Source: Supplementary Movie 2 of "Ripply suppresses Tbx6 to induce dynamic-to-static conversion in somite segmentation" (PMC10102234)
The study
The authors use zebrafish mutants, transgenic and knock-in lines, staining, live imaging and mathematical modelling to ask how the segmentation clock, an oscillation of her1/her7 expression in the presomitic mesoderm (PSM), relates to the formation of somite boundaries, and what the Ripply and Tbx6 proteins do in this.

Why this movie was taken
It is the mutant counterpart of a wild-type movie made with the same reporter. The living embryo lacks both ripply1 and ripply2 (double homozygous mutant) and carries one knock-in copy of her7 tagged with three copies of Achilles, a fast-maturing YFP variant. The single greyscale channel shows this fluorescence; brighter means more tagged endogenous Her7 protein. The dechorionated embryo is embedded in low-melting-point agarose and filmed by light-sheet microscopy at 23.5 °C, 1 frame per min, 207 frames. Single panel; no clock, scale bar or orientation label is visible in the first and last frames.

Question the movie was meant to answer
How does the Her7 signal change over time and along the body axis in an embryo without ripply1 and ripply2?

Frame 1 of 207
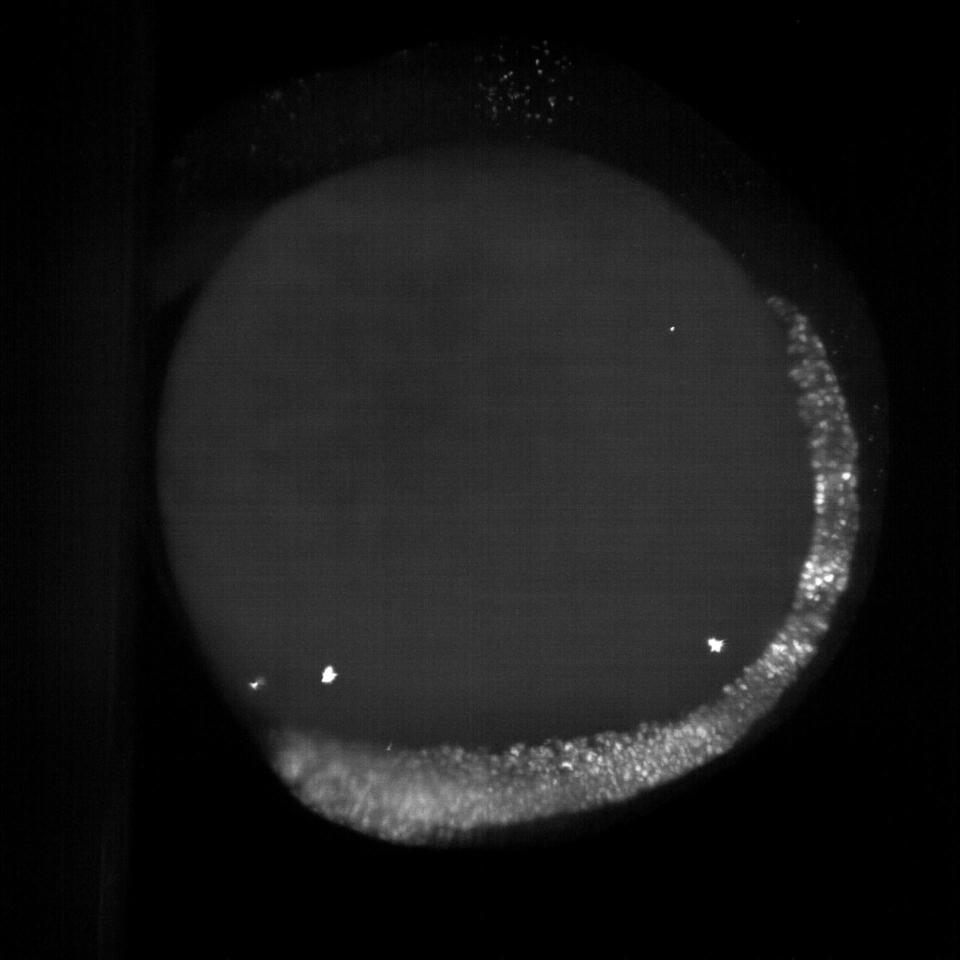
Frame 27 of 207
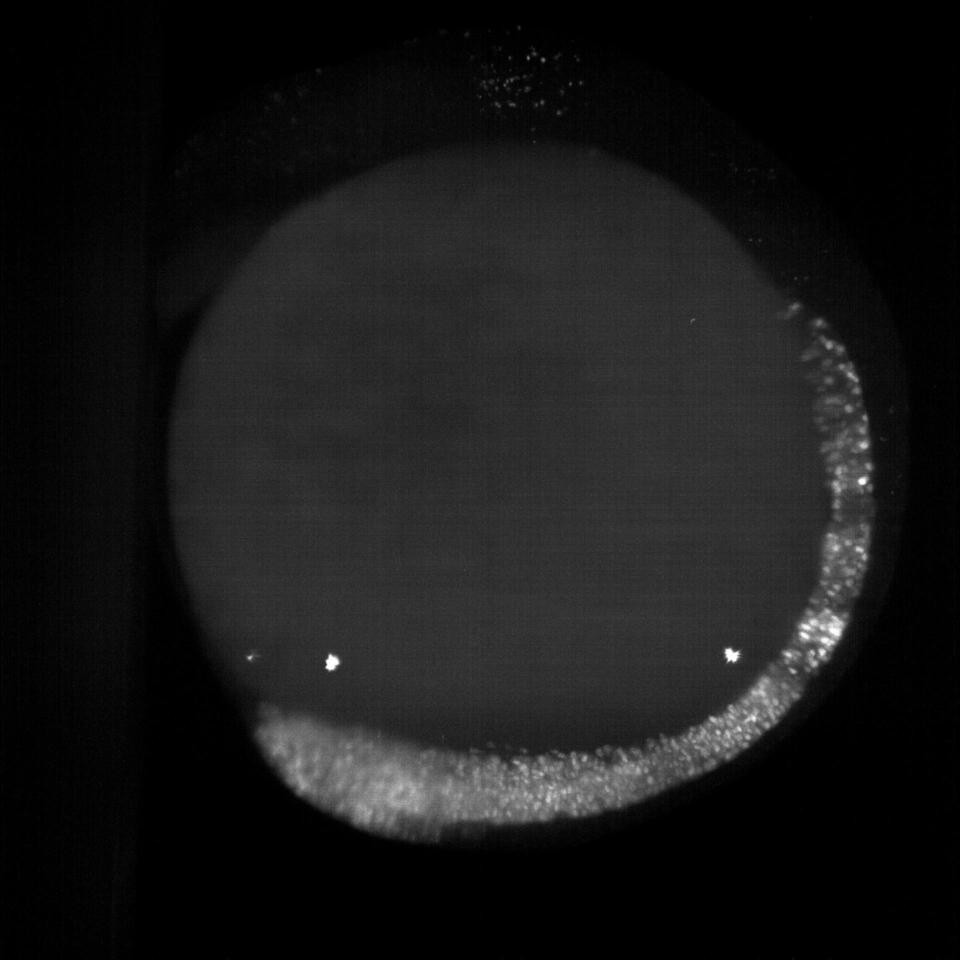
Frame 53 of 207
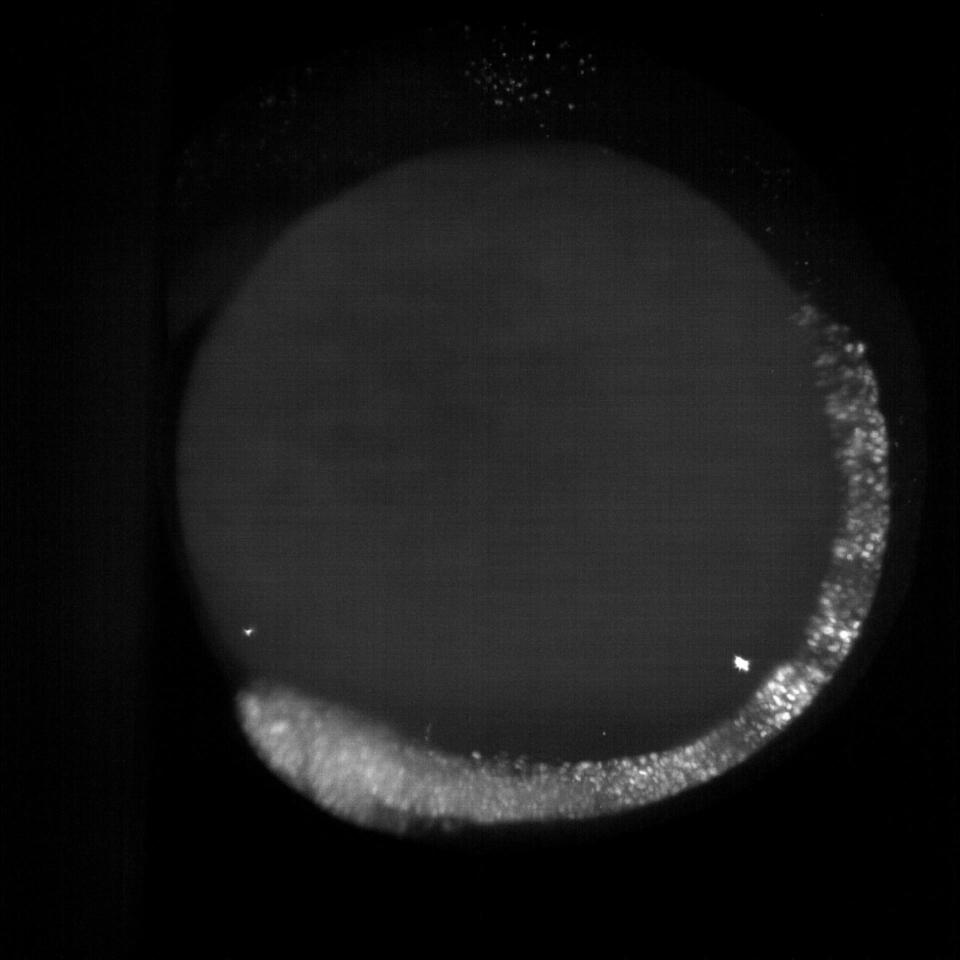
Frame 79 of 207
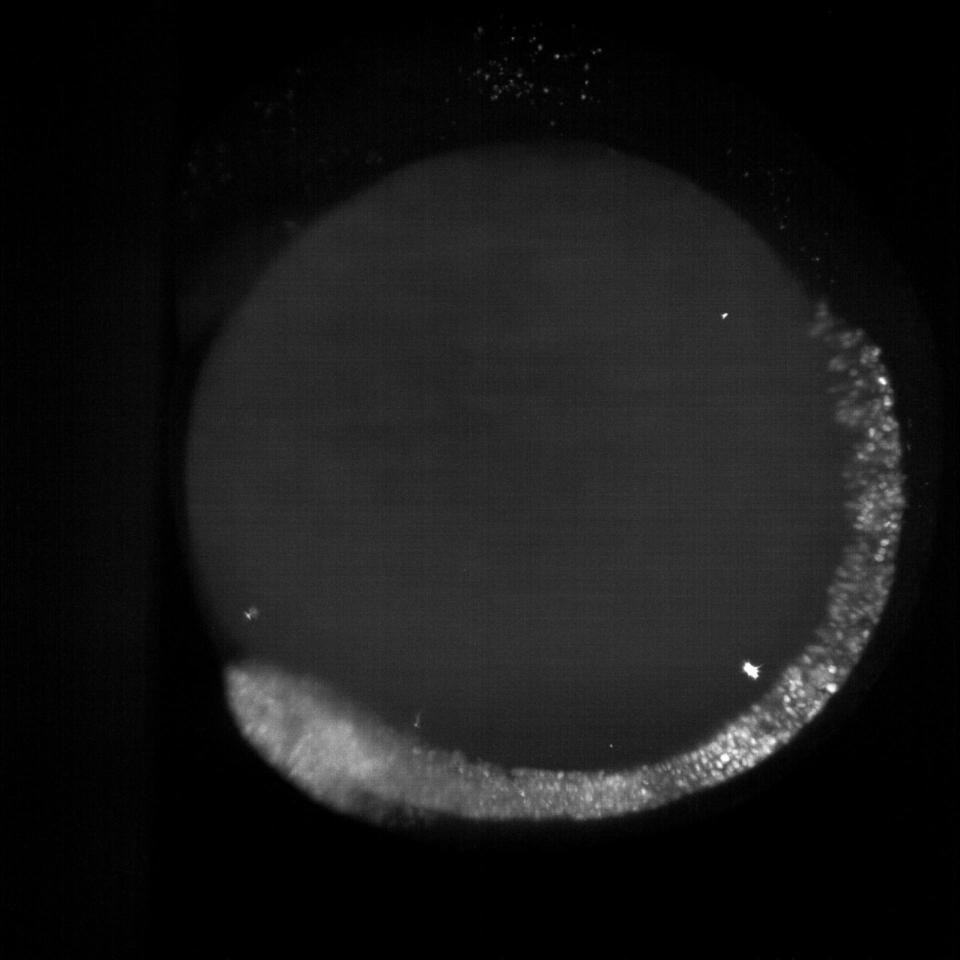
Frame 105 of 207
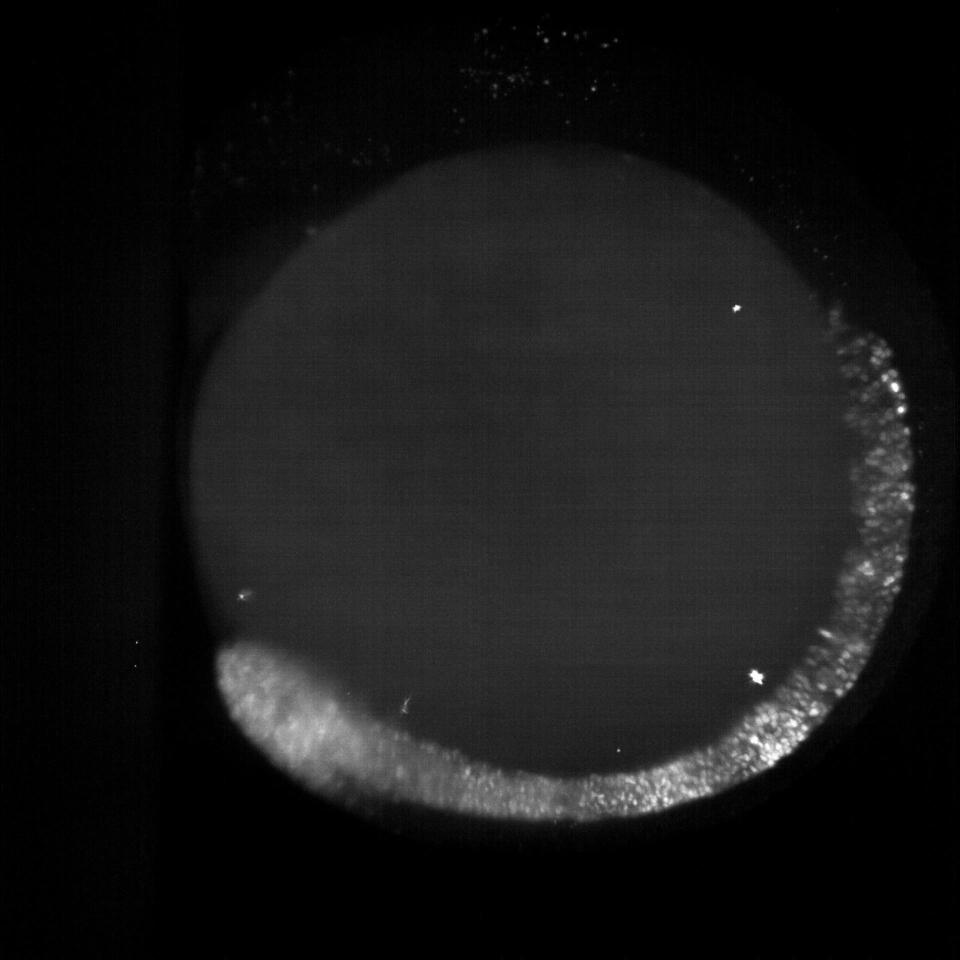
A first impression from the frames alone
Crest bookkeeping: more waves enter than leave, so the domain must store crests, compress them to cell scale, or lose some by phase slips. Seen: six handovers supply the strongest band in 207 frames, while tissue near the front shows about two peaks. The anterior domain roughly doubles in length. By eye, about three to four groups lie ahead of the broad zone at frame 1 and perhaps five to six at frame 207, though the late ones are hard to separate. Inference: if phase is continuous, crests must accumulate at the frequency difference between the two ends. If the countable crests fall short of that, the mottled anterior could be tightly wound phase or sites of phase slip, and not simply noisy cells.

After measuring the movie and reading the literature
Unstopped clock waves pile up as extra stripes
In one zebrafish embryo whose segmentation clock cannot stop, waves enter about twice as often as old tissue cycles, the visible stripes rise from about four or five to six instead of squeezing to cell size, and whether some waves are also lost depends on which part of the tissue is measured.

What went against the simple answer comes first. If every surplus wave were stored, all parts of the tissue should show no lost crests. Only the outer strip does: across three non-overlapping strips the net losses between 26° and 100° (frames 45-185) are 3, 2 and 0. Slip-free synthetic waves with matched noise reach the inner-edge, inner-half and full-width losses in only about 1% of runs, the middle-strip loss in 8%. So I cannot dismiss the losses as noise, nor trust their number, which changes with detrending.

What is solid is simpler. Normally each Her7 wave slows and stops where a somite will form. Here, in one embryo lacking both Ripply proteins, waves run on into old tissue. Followed in tissue-fixed coordinates, posterior tissue cycles about every 42 min and the oldest tissue about every 80-88 min until late in the film. The mismatch suspected by the first reader is real. Visible crests rise from four or five to six, while the wild type, measured the same way, holds two at 8 of 9 times.

Resolved stripes do not shrink to cell size. In the oldest tissue, spacing stays near 13° (about 80 px) to frame 141; tightening happens where tissue is still slowing. In the outer half, 26-100°, stored cycles grew by 1.49, exactly entry minus exit with no slips. Direct counting also finds the same six stripes in outer and full-width strips late on, which argues against a loss of two or three. But the count rose by only one or two, and a crest is missing near 15° at frame 191 in both strips.

Old tissue also halves in amplitude, and yolk-side rows lose agreement with the common phase. Fading, loss of synchrony, optical overlap or true merging could each produce missing crests; single-cell tracks and more embryos are needed. I put main storage at 0.6 and at least one real slip at 0.4.

The paper already shows persistent waves (Fig. 2h) and extra stripes (Fig. 2b,d; Supp. Fig. 3). I found no count or phase bookkeeping in the parts read. Its model keeps waves going (Fig. 7e), and gives a period nearly independent of Tbx6 (Supp. Fig. 17). Changing wave number from a frequency difference is known in wild type (PMC5497808). This is a modest new case of it; the cause, lasting Tbx6, is the paper's and was not tested here.

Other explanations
(1) Real phase slips or mergers. For: a net loss near 15-20° around frames 121-149 recurs in full, inner, mid and outer strips; inner and full-width losses exceed the noise null; the pipeline recovers an inserted slip in 75-97%. Against: zero net loss at 26-100° in the outer strip at every detrend width tried; the outer-strip 16° slip alone arises in 10-12% of slip-free runs at matching noise, 37-42% at full noise; strips share light, timings differ by tens of frames; stripe counts agree between strips. At least one real slip: 0.4.
(2) Fading and loss of synchrony, perhaps with blur, depth overlap or bright single cells the null does not model. For: amplitude at 10-22° falls 0.183 to 0.083; late inner-row coherence at 10-34° is 0.21-0.25, against 0.9 at 58°; signal-to-noise at 10-45° falls 3.19 to 1.79 in the inner edge, 3.50 to 2.71 in the outer edge. Against: matched random noise alone does not give the inner losses. Coherence is scored against a surface fitted to the outer strip, so it favours outer rows. Dominates apparent losses: 0.5. Overlaps with (1).
(3) Compression to cell scale: resolved stripes never go below ~13° in the oldest tissue; waves finer than the smoothing would be missed. 0.05.
(4) Drift: tracking shows the 6-86° tissue shifts under 5°. Rejected.

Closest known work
PMC10102234 (source, opened): same mutant and reporter, extra stripes and persistent waves; no bookkeeping seen. PMC5497808 (opened, passages), nearest principle: wave number as end-to-end phase difference that changes with time in wild type; there oscillation ceases at the front and wave number falls. PMC11643631 (opened, passages): cell-autonomous slowing and arrest in wild type; proposes Ripply may speed the stop. PMC7984840 (not opened, abstract): pattern recovery after Notch inhibition. Left as new: tissue-fixed periods and crest counts in one never-arrested embryo, and a strip-dependent, unresolved loss.

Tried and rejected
My first reading, that almost all surplus is stored and that inner losses are noise, was narrowed: it rested on the outer strip, and the matched-noise test went against it in the others. Inner-edge slips flip from +3 to 0 with a wider detrend and outer-edge slips from 0 to -2, so neither number is firm. The mid strip gave zero slips for frames 19-189 but 2-3 for 45-185, because early negative singularities (frames ~25-40) at the detrending edge cancel later ones. Full-strip defects at 18° and 30° survived changes of smoothing and detrend width. Wild-type phase in dark anterior tissue is background and was not interpreted. Neighbour order at 12 px is inflated by smoothing.

